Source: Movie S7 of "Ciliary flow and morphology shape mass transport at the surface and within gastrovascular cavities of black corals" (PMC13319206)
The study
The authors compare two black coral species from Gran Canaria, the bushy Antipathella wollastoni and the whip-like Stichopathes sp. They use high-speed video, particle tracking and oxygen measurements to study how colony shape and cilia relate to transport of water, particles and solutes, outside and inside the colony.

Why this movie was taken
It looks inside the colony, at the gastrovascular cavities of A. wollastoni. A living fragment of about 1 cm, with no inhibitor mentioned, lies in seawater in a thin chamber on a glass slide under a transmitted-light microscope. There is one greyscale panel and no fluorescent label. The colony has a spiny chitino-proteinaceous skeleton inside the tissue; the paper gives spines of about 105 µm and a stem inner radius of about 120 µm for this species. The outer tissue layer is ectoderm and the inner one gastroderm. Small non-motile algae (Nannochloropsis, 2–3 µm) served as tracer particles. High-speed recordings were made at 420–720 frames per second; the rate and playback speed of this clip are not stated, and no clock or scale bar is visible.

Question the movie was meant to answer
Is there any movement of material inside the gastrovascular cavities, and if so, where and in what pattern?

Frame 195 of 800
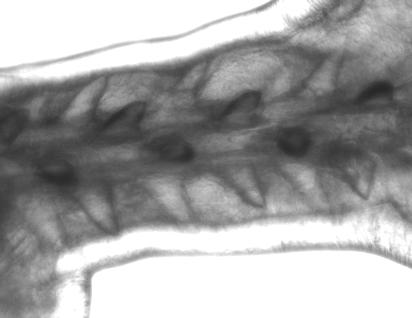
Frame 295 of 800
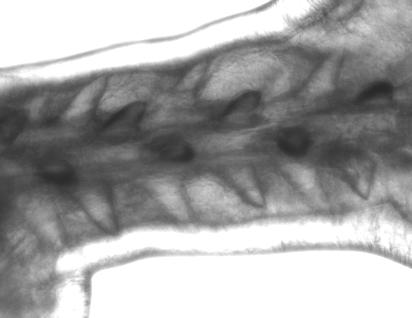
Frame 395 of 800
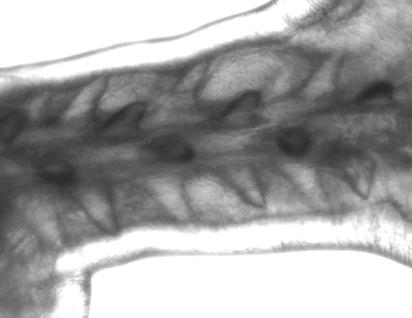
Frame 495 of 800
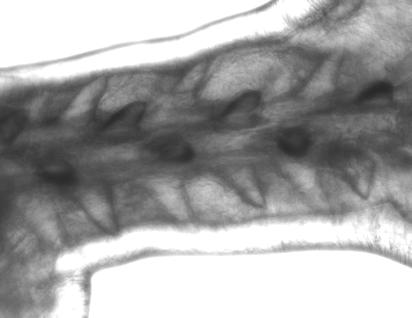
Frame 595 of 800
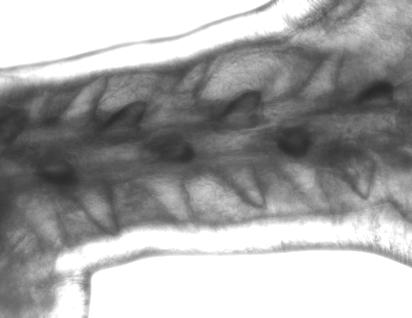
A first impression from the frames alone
Standing eddy between two spines, visited by successive bodies. Seen: a body entering near frame 307 curls down toward the stem and goes back across the pale spine by frame 339; a second body entering near frame 453 repeats the path and turns back after frame 477. The repeat suggests a lasting recirculation cell, not a chance turn. Inference: such cells would hold particles and solutes longer next to the gastroderm, which could help digestion or uptake while the through-lanes carry material onward.

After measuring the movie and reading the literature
Internal coral stream repeatedly turns back between spines
In one pocket inside a living black coral branch, two drifting bodies followed almost the same turning path and the surrounding material turned the same way in four of six stretches of the movie, but a lasting closed whirl that holds material was not shown.

Black corals carry fluid and food through narrow cavities between living tissue and a spiny skeleton. The question here is whether one pocket between two spines holds a lasting whirl. The answer is: not shown. The side that would close the whirl is not detected over the whole movie, and depth, residence time and the role of cilia could not be tested.

The first reader's paths are real. With the static background removed, one body enters near frame 307, runs down beside the dark spine and is back at the pale spine by 339. A second enters near 453, pauses, descends by 477 and is back by 495. The first stays within 5 px of the second's loop, and their signal is about four times that at the same places at other times. The second then turns left and down again. Another body, at 331-345, runs out to the left without turning, so the turn is not the only route.

Two paths could be luck, so I measured the average motion. Leaving out the time windows of both bodies, material still runs left along the outer wall, down beside the spine and right nearer the stem, in every bootstrap resample; shuffled frames give almost nothing. It is not steady. All three sides have the right sign in 4 of 6 time windows, and the descending side is near zero in the window that contains the first body. The fourth side has the closing direction in only 3 of 6 windows, all after about frame 455. Average streamlines mostly make less than one turn and leave to the right.

The best reading is a recurring, unsteady U-turn between two opposing lanes, perhaps closed part of the time. Streams at different depths, or a path partly around a spine, remain possible. Several tests did not help the eddy: loop counts also arose from shuffled data, and automatic tracks had equal numbers of left and right heading turns.

This is one pocket in one fragment. The three other movies opened show tentacles; one appears to have return flow in a spineless tentacle, so spines may not be required for recirculation.

The paper reports bidirectional flow in this movie and says spines divide the cavity into flow domains. Fig. 7B marks this pocket as moving, without direction. External coral vortices are known. What is new is a small local detail: where two lanes join. Retention, digestion and uptake are untested; recordings at several depths, with and without ciliary arrest, would decide.

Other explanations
1. Lasting closed eddy (first reader). For: body 2 nearly closes a loop and turns again; all four legs in 3 of 6 windows. Against: closing leg not different from zero overall, and of opposite sign in the first three windows (+0.02, +0.20, +0.16); only 2 of 304 mean-flow seeds make a full counter-clockwise turn, though that test is weak because shuffled frames gave loops in 56% (counter-clockwise) and 33% (clockwise) of seeds. About 0.15.
2. Streams at different depths seen in projection, or a helical path partly around a spine. For: bodies change appearance along the path; one focal plane. Against: each named body is followed through the turn. About 0.2. It was one of the first reader's refuters and cannot be tested here.
3. Chance turns, identity swaps or noise. For: bodies meet at 469-471, and identity is ambiguous for body 1 at 341-351; automatic tracks have balanced heading turns, 4 vs 4. Against: legs survive leaving both bodies out; linking shuffled frames gives 1 track against 47. About 0.05.
Active swimming of the bodies was not tested; the mean flow of other material goes the same way.

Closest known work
Nearest: PMC13319206 (opened, the source): same movie, bidirectional flow and spine-defined domains; new here is only where and how the lanes join in one pocket. PMC7200650 (opened, passages): stationary ciliary vortices, 200-500 micrometres, on the outer surface of Porites lutea; same kind of cilia-linked recirculation, but outside the tissue and larger. PMC13111671 (opened, passages): surface currents across cnidarians; cites internal ciliary flow in octocorals (Harmata et al. 2013, not opened); no spine pockets. PMC11658467 (search abstract only): sequentially bidirectional gut flow in flatworms, linked to contractions. PMC5862459 (search abstract only): vortices behind backward-facing steps in fish mouths. Seven searches gave no internal eddy between black-coral spines; older non-open work on coral and octocoral circulation was not read.

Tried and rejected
Ensemble cross-correlation PIV locked to zero displacement (a check returned nothing); replaced by least-squares gradient flow, which may underestimate speed. Streamline-loop counting cannot discriminate: loops also appear in shuffled data, and by thirds the counter-clockwise share was 58%, 0% and 12%; 27 of 304 seeds looped clockwise, in the dark area below the pocket. Ring circulation was counter-clockwise in 6 of 6 segments at radius 8 and 16 and 5 of 6 at radius 12, but the centres were picked as the strongest, so this is biased. Automatic track winding: 16 counter-clockwise vs 6 clockwise beyond 180 degrees, 6 vs 2 beyond 270, with a centre chosen per track; net heading turns 4 vs 4. The half-to-half vector correlation of 0.70 has no null computed. Not run: residence times, comparison of pockets by spine spacing, depth. Digestion or uptake: no data. Absolute speed: frame rate unknown.

